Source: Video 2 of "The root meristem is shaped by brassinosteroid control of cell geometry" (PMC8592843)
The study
The authors image roots of Arabidopsis thaliana seedlings with normal, low or high brassinosteroid signalling, measure the geometry and growth of meristem cells, and model radial growth of the root.

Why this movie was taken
It is the live imaging used to track how cells are displaced along the meristem. Seven-day-old seedlings grew in channels moulded in agar medium and were filmed on an inverted confocal microscope (20x air objective). All roots carry 35S-Lti6b-eGFP, a plasma-membrane marker that outlines cells (greyscale). Each frame is a standard-deviation Z-projection; images were stitched. Six roots lie horizontally, two per condition, labelled at right: top, bri1 (bri1-116, lacking the brassinosteroid receptor BRI1); middle, wild type (WT); bottom, WT with the brassinosteroid brassinolide (BL) added to the medium. Images were taken every 30 min for 6 h in total; the file has 12 frames. The printed "6 h" is the same in the first and last frames, so it does not seem to be a running clock. Scale bar 50 µm.

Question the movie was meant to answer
How do roots grow, and how do cells move along the meristem, in each of the three conditions?

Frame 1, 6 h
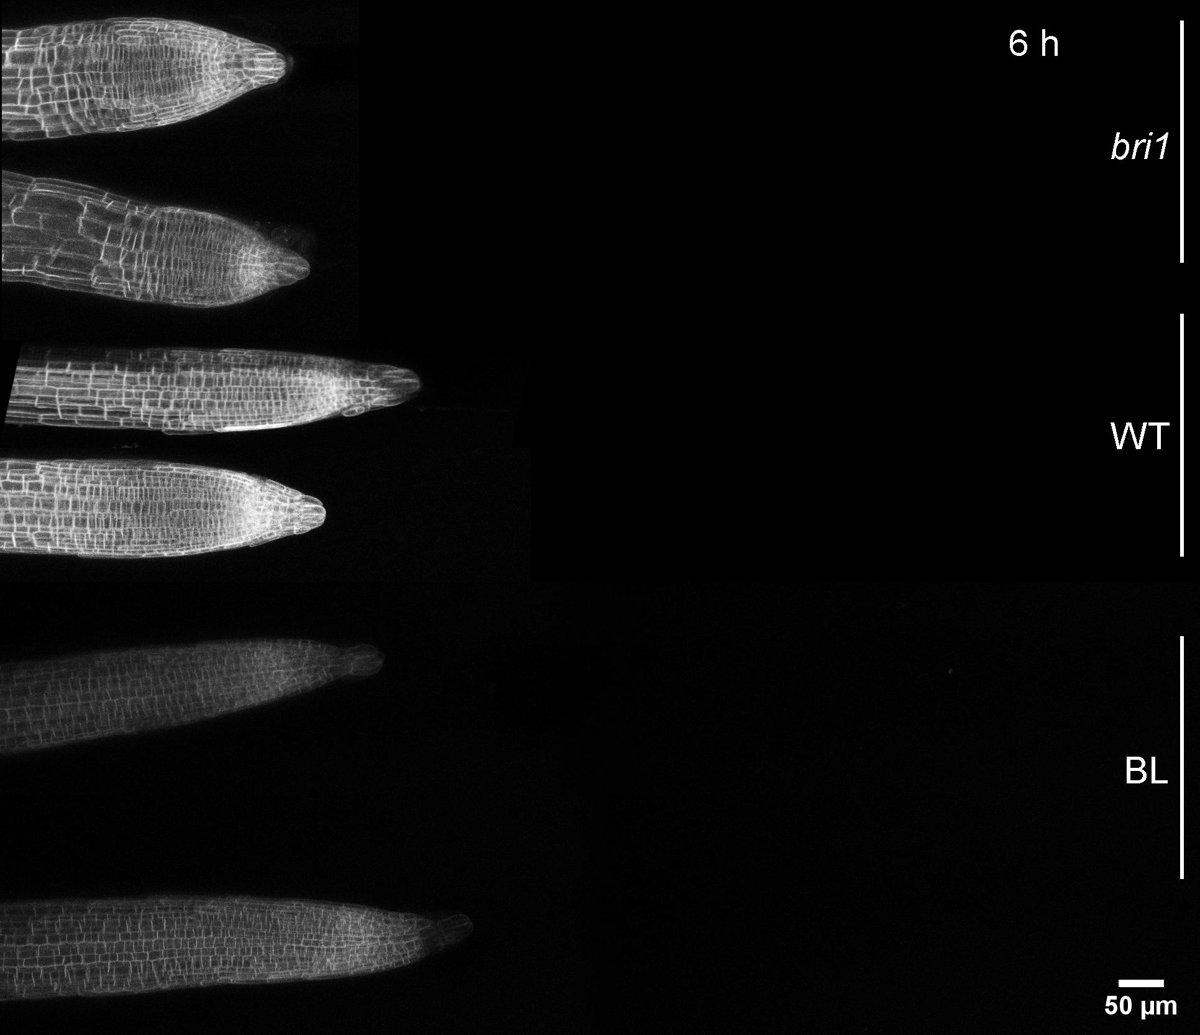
Each root tip is a cell production line. Stem cells around the quiescent centre, just behind the cap, feed files of cells that grow slowly and divide in the meristem, then stop dividing and elongate rapidly. Plant cells are cemented to their neighbours and do not migrate, so growth of every cell between a given cell and the tip adds to their separation, and the tip is driven forward through the medium. From other work, brassinolide binding to BRI1 at the plasma membrane relieves inhibition of BES1/BZR1 transcription factors, which alter wall, growth and division genes. Comparing receptor loss, normal signalling and added hormone asks how this pathway sets growth along the root versus across it.

At the start, Lti6b outlines intact, ordered files in all six roots. The bri1 meristems are blunt and broad, about 135 and 120–125 µm across against about 97 and 120 µm in WT, so the wider WT root nearly matches the narrower mutant. Large cells lie unusually close to the bri1 tips, especially in the second mutant, suggesting a short meristem with more radial expansion. WT cells lengthen more gradually away from the tip. BL roots taper gently, with no obvious rapid-elongation zone in view; their weaker marker signal cannot be read as slower growth. Growth rates cannot be judged from one frame.

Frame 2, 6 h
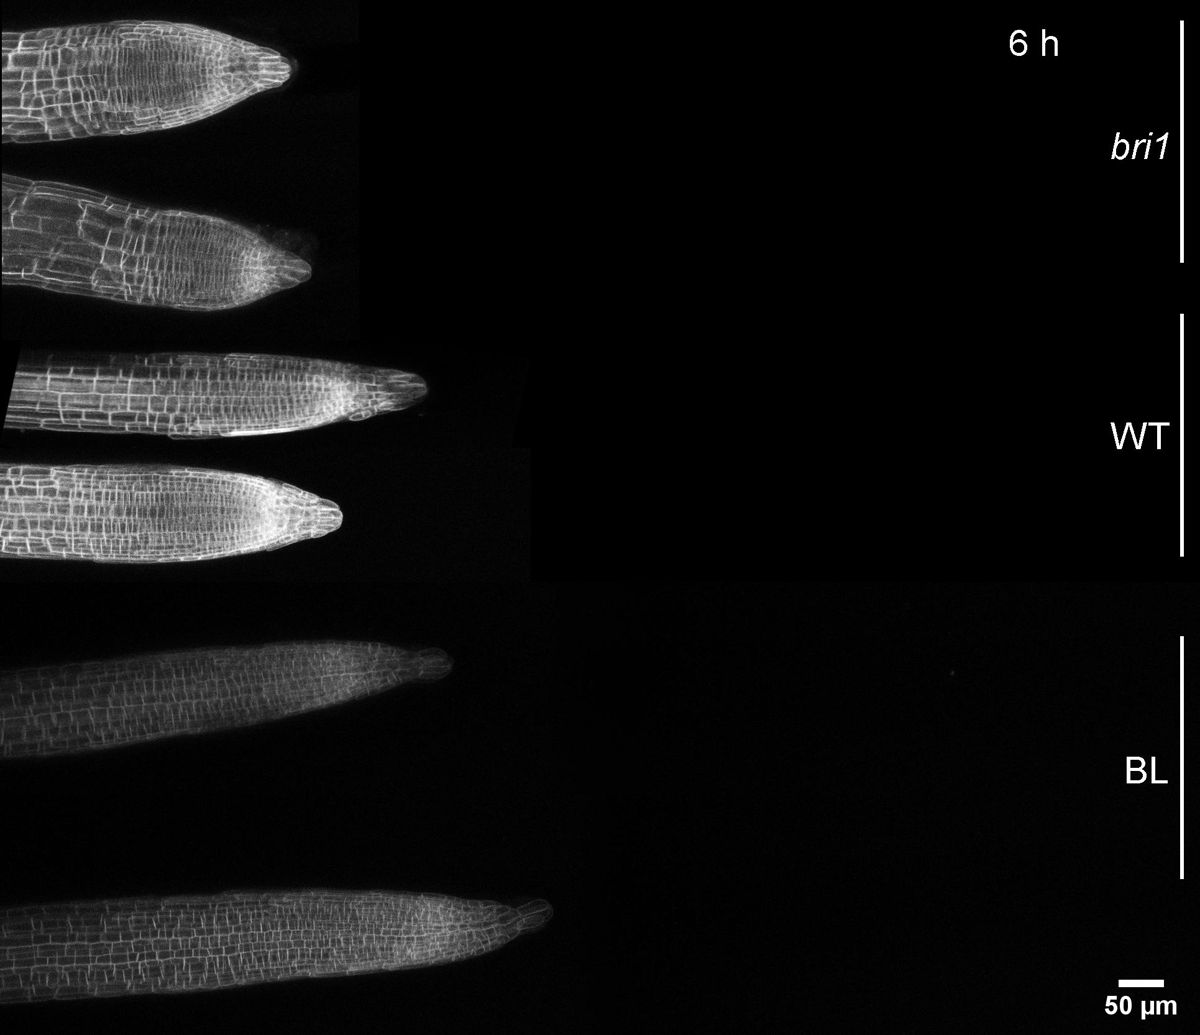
The brassinolide-treated roots are extending far faster than the others: their tips advance about 75–90 µm, against roughly 10–20 µm in WT and only about 2–5 µm in bri1. In the BL roots, the dense distal meristem and the cap move forward together with little change in shape, while cells further from the tip enter the view. Most of the push must therefore come from cells elongating behind the visible region. If this is a single 30-min step, BL tips are growing at roughly 150–180 µm per hour.

Brassinosteroid responses probably promote wall loosening, letting turgor lengthen these cells faster, though the frames do not test this. In bri1, the large cells near the tip evidently do not produce rapid advance: being big early is not the same as elongating quickly. No root visibly changes width, and divisions are not resolved. With two roots per condition, and seedling slippage not excluded, the ranking is provisional.

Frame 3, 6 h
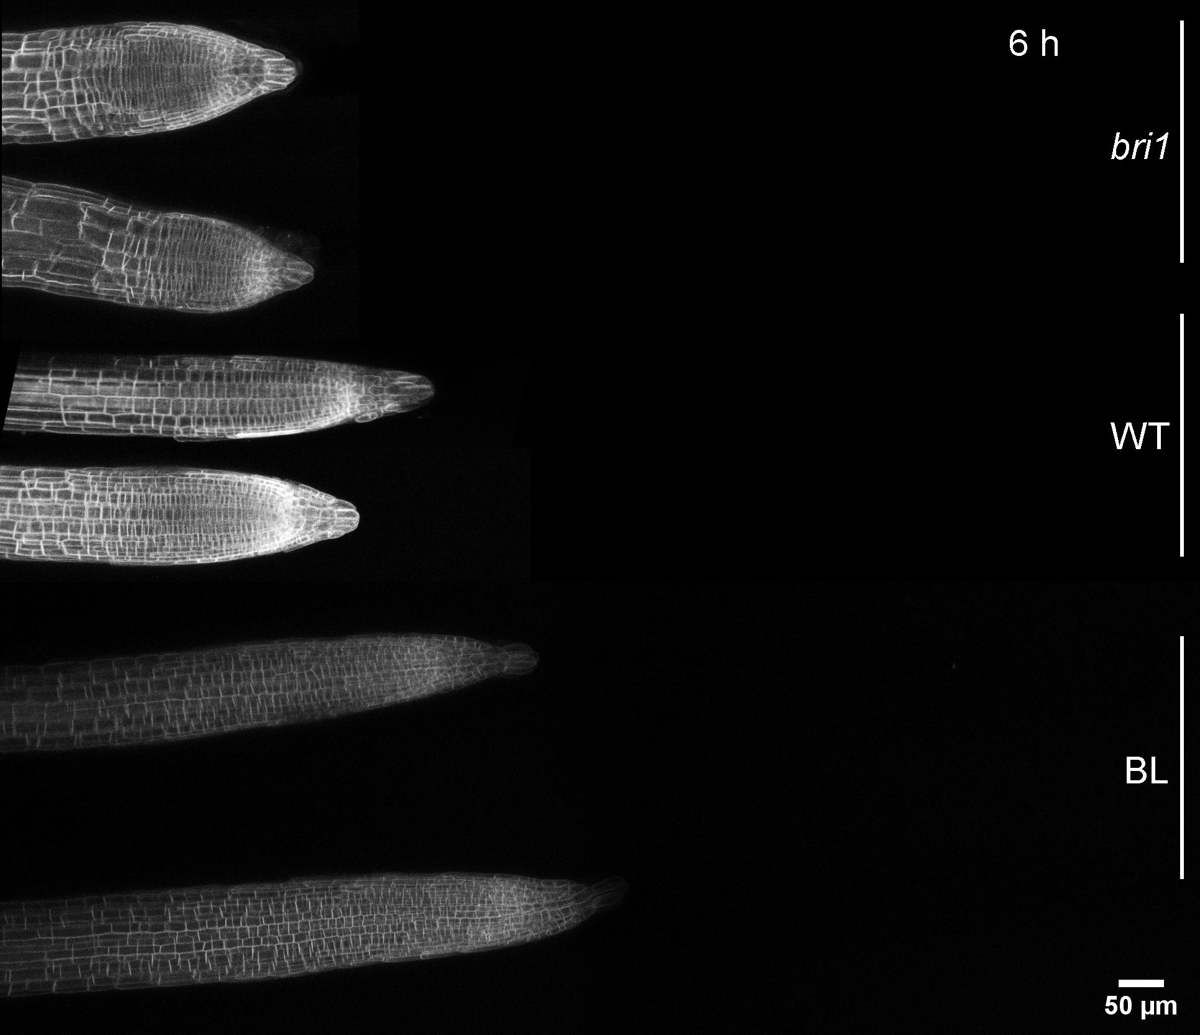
The brassinolide-treated roots hold their fast growth: the upper tip advances about 94 µm and the lower about 80 µm. This repeat makes a one-off slip of the seedling less likely and suggests that steady cell elongation is driving the tips. Longer cells are entering view behind the BL meristems, while the small-celled region and cap travel forward largely intact. The lower cap is fading as it crosses into the next image tile, so this is not loss of the marker.

WT tips advance about 7 and 19 µm, and much of the slower root's growth zone is already in view. Its meristem moves almost as one piece, but cells about 320 µm behind the tip move only 6 µm and cells about 435 µm back less than 2 µm. Elongation between those positions therefore supplies more than half of the advance, with the root behind nearly still. In the faster WT root the rearmost visible cells still move about 16 µm, so most of its drive lies out of view. The bri1 tips gain roughly 3 and 5 µm, below both WT roots. In the second mutant, cells about 260 µm back move less than 1 µm, so its weak growth arises unusually close to the tip.

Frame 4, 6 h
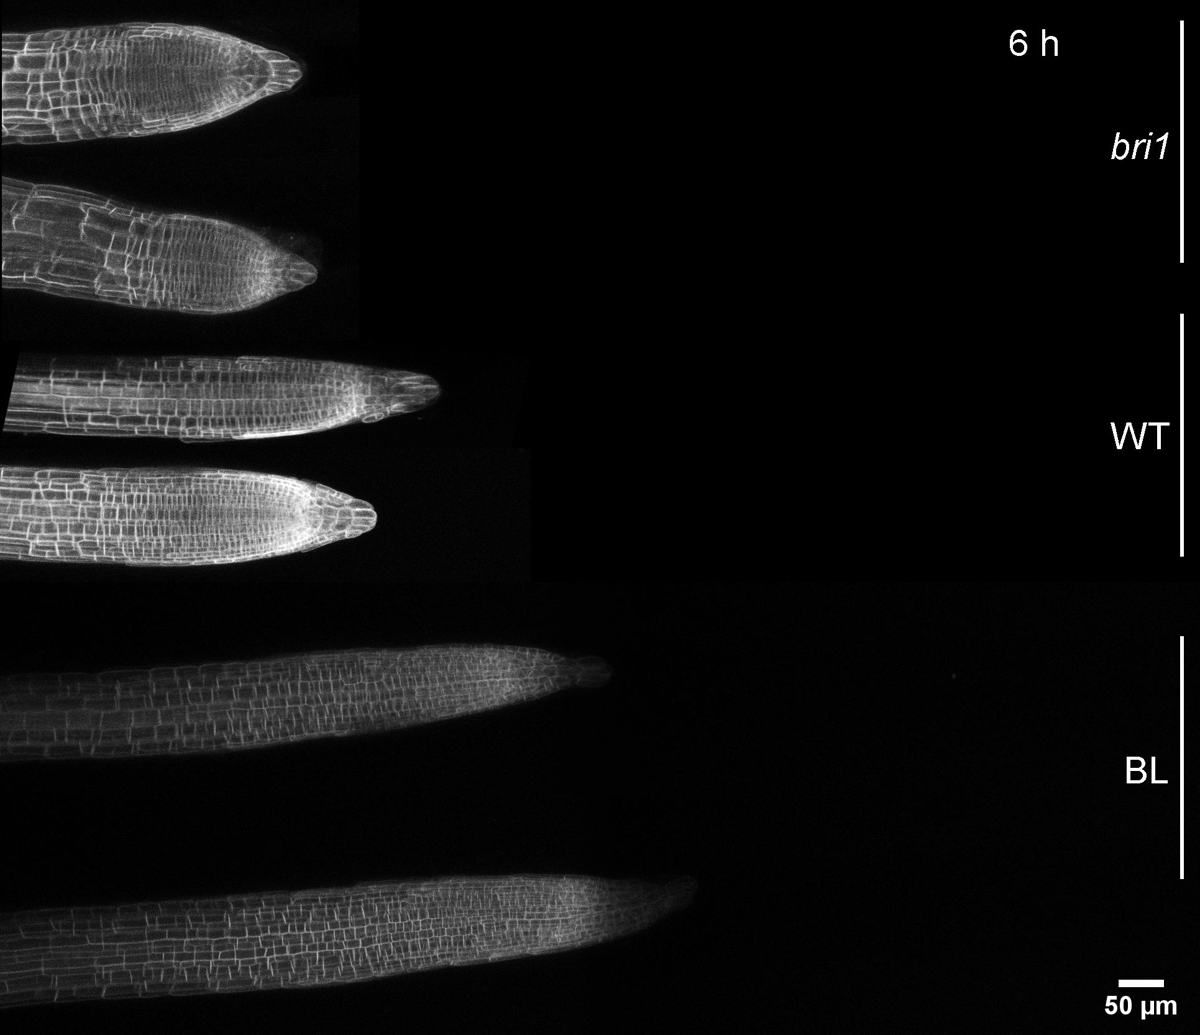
The brassinolide-treated roots stay fast for a third interval, each tip advancing about 80 µm. That persistence suggests cells are passing through elongation in a sustained flow, with each cell that finishes replaced by the next. In the upper BL root, a recognisable junction between cell files roughly 250 µm behind the tip moves almost as far as the tip. That whole stretch therefore adds only a few micrometres, and its cells are mainly carried forward by faster expansion behind them. Some of that expansion is now in view: cells about 570 µm back move only about 59 µm, so roughly a quarter of the advance is made ahead of them.

The WT tips gain about 7 and 19 µm, repeating their earlier difference, with cap and meristem again moving nearly as a unit. The bri1 tips creep about 3–5 µm without visible widening, so their breadth is either built slowly or was established earlier.

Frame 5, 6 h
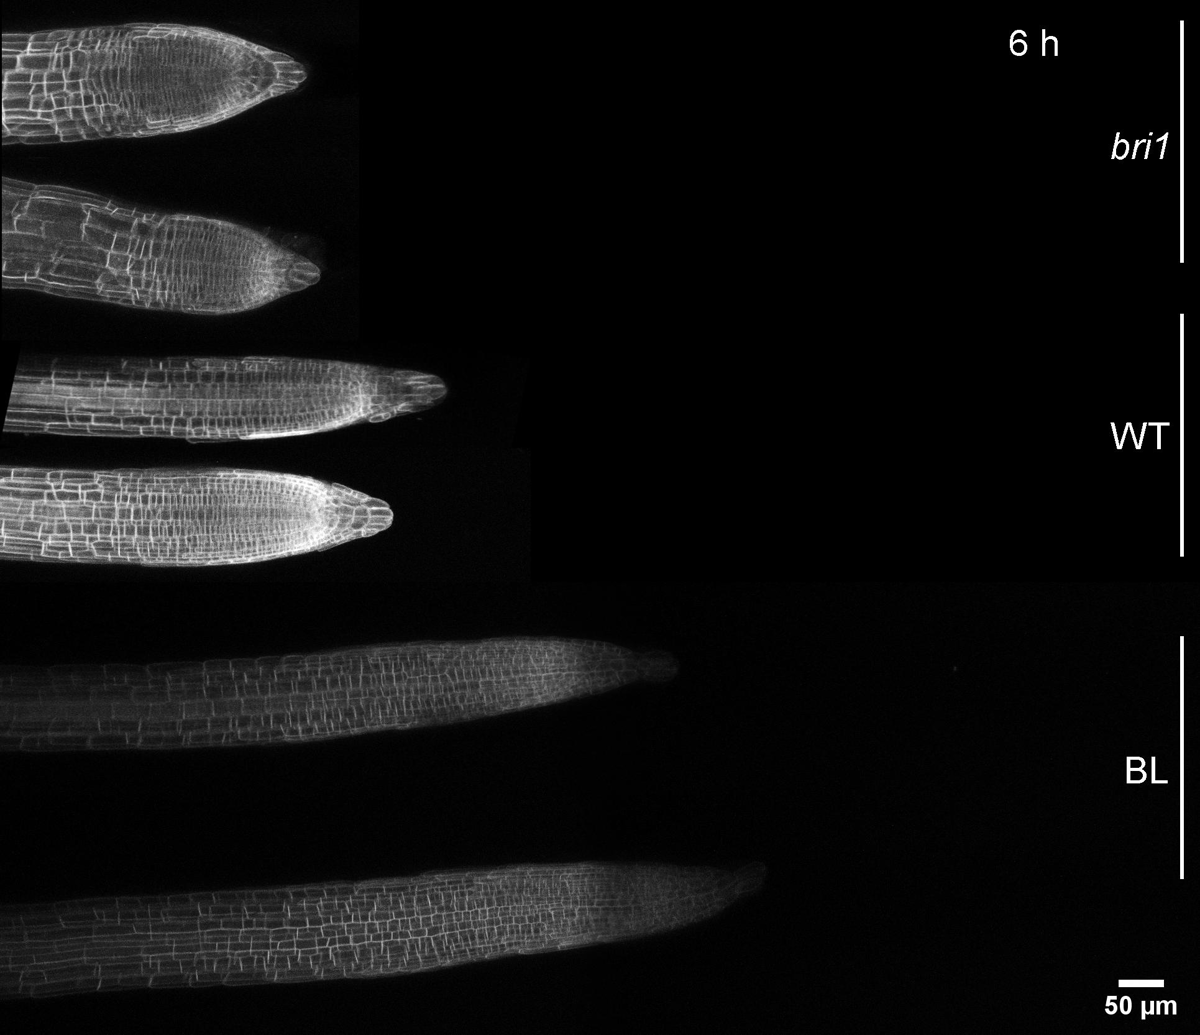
The BL roots sustain rapid growth for a fourth interval, and both tips advance another 75–80 µm. As they move on, more of the rear of the growth region comes into view. In the upper root, Lti6b-outlined crosswalls become sparser toward the shoot, where short meristem cells give way to longer ones. This gradient fits cells leaving slow growth for rapid elongation, although some of the fastest-expanding cells probably still lie out of view. The file junction followed earlier again gains only a few micrometres on the tip, so the distal roughly 250 µm is still mostly being carried.

WT tips gain about 8 and 18 µm, keeping their individual rates, while bri1 tips gain about 3–5 µm, with no visible change in width. Added brassinolide and receptor loss thus remain at opposite ends of the ranking, though the slower WT root is close to bri1.

The upper BL meristem now dims at the same fixed place as the lower one, supporting a tile boundary rather than marker loss.

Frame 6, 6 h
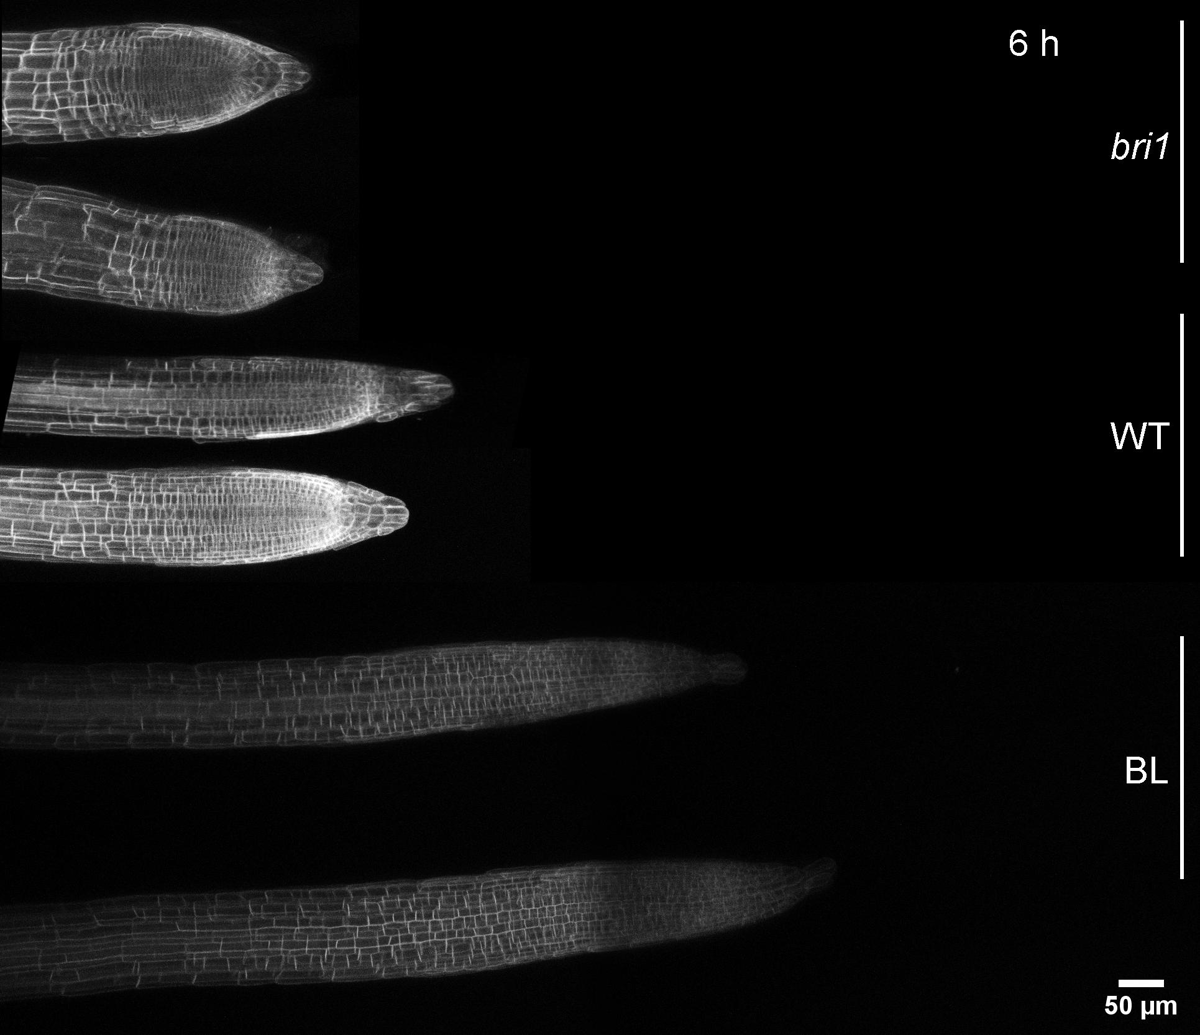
The BL roots keep their elongation flow going for a fifth interval: both tips advance another 75–77 µm, for a total of roughly 400 µm. The distal meristem again contributes very little. In the upper root, the file junction moves about 74 µm against about 76 µm for the tip, so the roughly 255 µm between them lengthens by a couple of micrometres at most, close to measurement error. The crosswalls around the junction keep their arrangement, as expected of cells that share walls and cannot slide past one another. Behind it, longer cells continue to enter view, so added brassinolide is most plausibly speeding or prolonging elongation there rather than in the distal meristem.

The WT tips gain about 8 and 18 µm, with the lateral root cap edges carried along at nearly the same speed. The bri1 tips gain about 4–5 µm without measurable widening. Slow forward growth in bri1 is therefore not offset by rapid swelling on this timescale.

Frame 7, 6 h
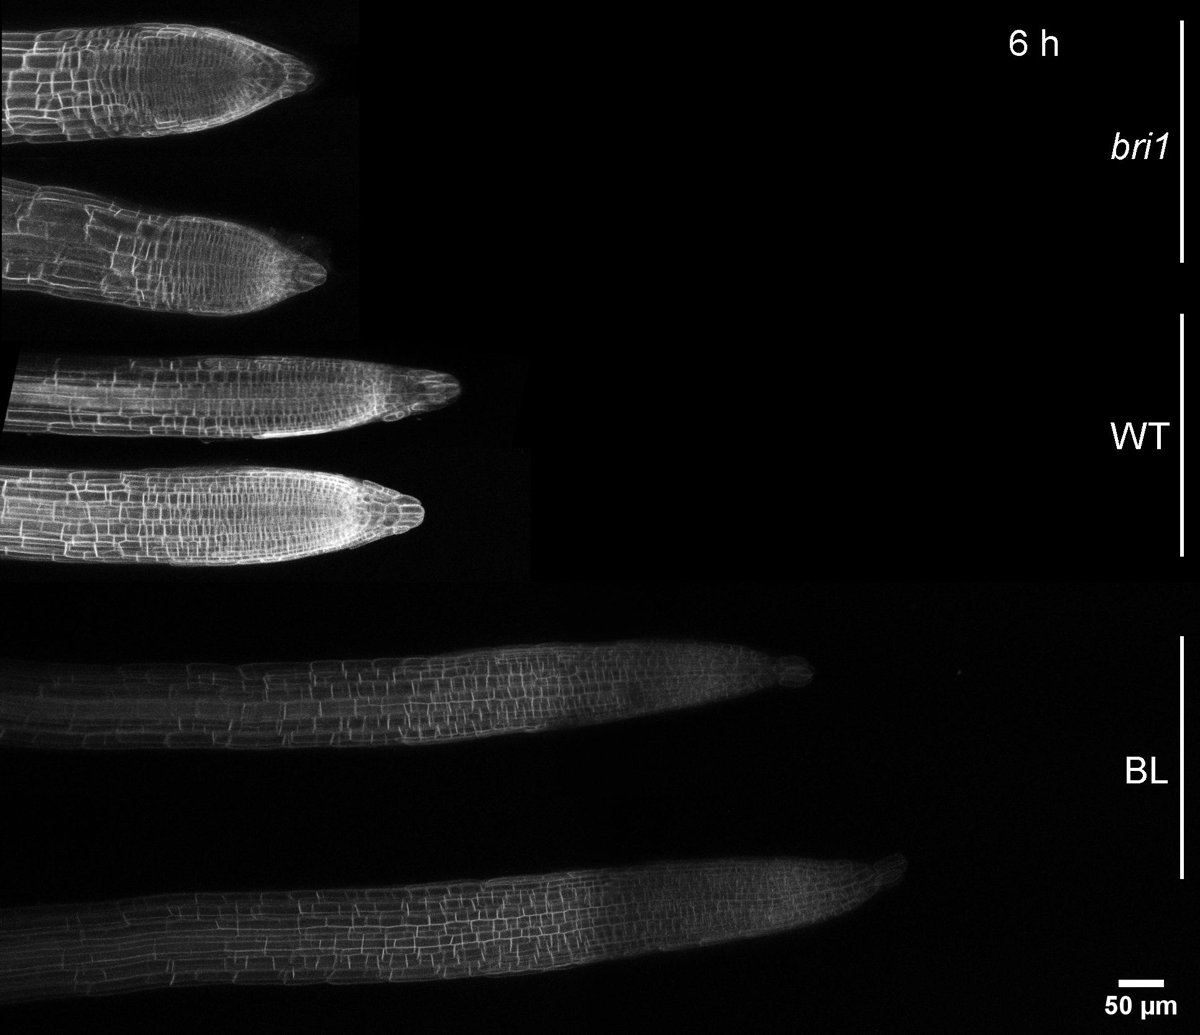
Elongation behind the BL meristem is now in view and strong enough to account for most of the tip's speed. In the upper BL root, cells about 495 µm behind the tip move about 62 µm, those 630 µm back about 48 µm and those 800 µm back only about 26 µm, against about 74 µm for the tip. The distal roughly 250 µm, ahead of the file junction, gains only 2–3 µm. Nearly two thirds of the advance thus arises in the visible root, and most of that behind the meristem. The lower BL root shows the same fall, from about 78 µm at the tip to 57 µm at 630 µm back and 26 µm at 900 µm back. This directly supports the earlier inference that BL growth comes from cells leaving the meristem, probably through turgor stretching loosened walls, which the movie does not test.

Both BL tips hold their rate (about 74 and 78 µm). The WT tips gain about 8 and 17 µm, and the bri1 tips about 3–5 µm without visible widening, so the ranking among conditions is unchanged.

